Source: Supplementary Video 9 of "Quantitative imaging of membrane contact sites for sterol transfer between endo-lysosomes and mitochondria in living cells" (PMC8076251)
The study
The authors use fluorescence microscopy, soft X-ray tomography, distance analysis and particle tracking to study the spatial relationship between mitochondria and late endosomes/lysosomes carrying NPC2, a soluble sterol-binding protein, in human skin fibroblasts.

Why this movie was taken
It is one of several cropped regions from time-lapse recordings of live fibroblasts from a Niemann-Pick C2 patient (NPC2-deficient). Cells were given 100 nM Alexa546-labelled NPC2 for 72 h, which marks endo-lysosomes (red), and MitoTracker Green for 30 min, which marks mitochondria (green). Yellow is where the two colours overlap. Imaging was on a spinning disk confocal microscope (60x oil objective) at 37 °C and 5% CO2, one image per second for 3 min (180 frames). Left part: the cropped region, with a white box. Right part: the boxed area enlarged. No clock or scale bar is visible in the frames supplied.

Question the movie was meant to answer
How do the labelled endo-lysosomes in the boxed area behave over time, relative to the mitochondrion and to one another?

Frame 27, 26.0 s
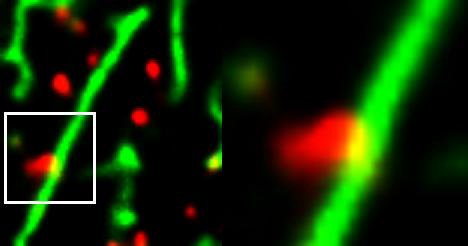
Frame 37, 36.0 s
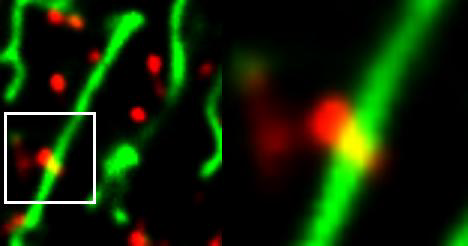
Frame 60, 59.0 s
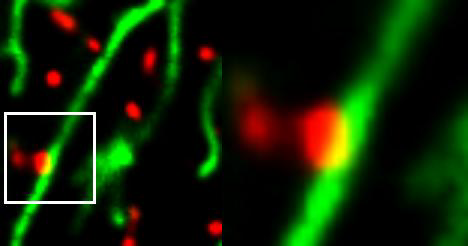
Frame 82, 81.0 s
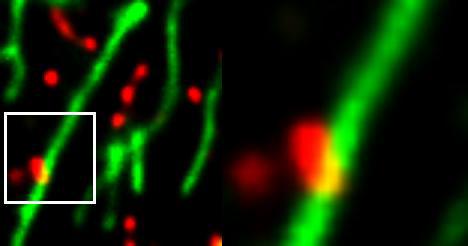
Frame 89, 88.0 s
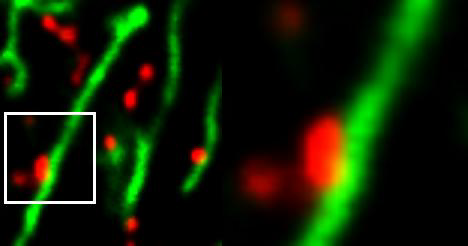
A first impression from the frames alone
Two mitochondria gain a thin strand between them for about 100 s, then lose it. Seen: at 14-26 s the vertical mitochondrion ends bluntly, well clear of the compact one. From 30-36 s a faint MitoTracker strand runs from its tip toward the compact mitochondrion; at 66 s it also seems to send a faint branch toward the right-hand mitochondrion. A strand is still clear at 107-132 s, is barely visible at 138 s and is gone by 143-145 s, leaving a blunt end. Established: mitochondria can be pulled into thin tubules along microtubules, fuse and divide. Inference: this may be a complete cycle of tubule extension, joining and separation; the notes call the boxed mitochondrion undivided but do not follow this link. A strand moving out of focus is the main alternative.

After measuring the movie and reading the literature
Thin mitochondrial strand joins neighbours, breaks, then reappears
In one place in one living human skin cell, a thin thread of mitochondrial dye bridged the gap between two mitochondria for about 108 seconds, parted near one of them, shortened towards the other and began to reappear faintly half a minute later; whether the two truly merged was not tested, and this kind of behaviour is already well known.

What could not be tested comes first. One optical plane cannot prove that a strand has not left focus, and without photoactivation or fission and motor markers neither fusion nor mechanism can be shown. The account rests on one event in one cell.

Mitochondria constantly send out thin tubes, join and divide. The first reader noticed one such thread outside the box in Video 9, and it is there. A connectivity measure between the vertical and compact mitochondria is at or above threshold in 0 of frames 1-27, in 104 of 104 frames 37-140 (unbroken from frame 33, 108 frames), and in 1 of 40 afterwards. It reads 54-243 within one mitochondrion and never reaches threshold across two other dark gaps.

The story differs from the first reader's in three ways. Onset is not clean growth from the upper tip: at frame 28 the piece touches the compact body, at frame 30 nothing is seen, and it is steady only from frame 33. At loss, a gap opens beside the compact body at frames 141-142 and a blob-tipped tail shortens upwards within about three seconds. Finally, a faint strand returns along the same path at frames 172-180, so separation did not last, although it reaches threshold in only one of those frames.

Defocus was tested through strand width. The middle and lower strand did not widen at loss, which favours withdrawal. But the upper strand widened for about five frames and the whole strand dimmed before the gap opened, and the neighbouring shaft dimmed while keeping its width. The result is mixed. I put a real bridging and parting tubule at about 65%, a single tube leaving and re-entering focus at about 25%, and true fusion at about 35%.

By eye, 3 of 5 sister movies have thin or faint strands, one with parting and apparent rejoining, but 0 of 5 show the full sequence. Fig. 7 has no box for this region; Figs 8, 9 and S8 show contact sites only. The text passages read report mitochondrial fusion, fission and branching in general, and the Video 9 legend speaks only of endo-lysosomes.

The nearest paper describes tubules that protrude and then disconnect or retract; others describe motor-driven tubulation and fusion followed by fission. A faint endo-lysosome tubule touches the tip during onset, but the correlation is modest and confounded by shared trends. This is a sound observation of a known behaviour.

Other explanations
1. One tube always present that moves in and out of focus (about 25%). For: one-second flicker at frames 28-32, dimming along the whole strand before the gap, upper-strand widening, faint return at frames 172-180. Against: the gap opens at one end, middle and lower widths do not grow, and a blob-tipped tail shortens. Not excluded without z-stacks.
2. Separate thin mitochondrion passing or overlapping, never joined (about 10%). For: at frame 28 the piece is detached from the upper tip, and a separate body passes at frames 18-19. Against: 108 frames of two-ended alignment while the partners move.
3. An endo-lysosome tubule pulls the strand: a possible mechanism under the main reading. A faint red tubule touches the upper tip during onset. Link strength and red signal correlate r = 0.45 over frames 20-50, but both trend over time, and red does not sit on the advancing strand tip. Not established.
4. Noise, drift, spliced frames or display artefact: excluded.

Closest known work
Nearest: PMC10998583 (opened). A thin tubule protrudes and disconnects at the body-tubule junction or along the tubule, or retracts; some fuse with others. Same behaviour; differs in cell types, outer-membrane label and DRP1/MFF and force tests.
PMC7478960 (opened): KIF5B-driven tubulation; tubules extend, retract and fuse. Differs in super-resolution and motor genetics.
PMC3359327 (opened): fusion followed by fission in HeLa and MEF, imaged every 15-20 s; population counts, no thin-strand focus in the passages read.
PMC6513570 (search result only, not opened): connecting or free-ended nanotunnels in muscle EM; static.
Left as new: only one more example, in an NPC2-deficient fibroblast, with 1 s timing of the same corridor being used again.

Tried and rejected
The bottleneck script failed in checks (coordinate bug; the all-zero positive control exposed it). A check is used, with a check for counts and repaired negative controls. In a check the boxed-compact control read 20-152; after removing the painted box it fell to at most 6, so that was line leakage. The tip list in a check was noisy and not used. Width test: rows are measured horizontally on a slanted, kinked strand, so widths are only comparative, and lower rows may include the compact body. Endo-lysosome lead: unproven. No micron scale is given because none could be verified for this crop.

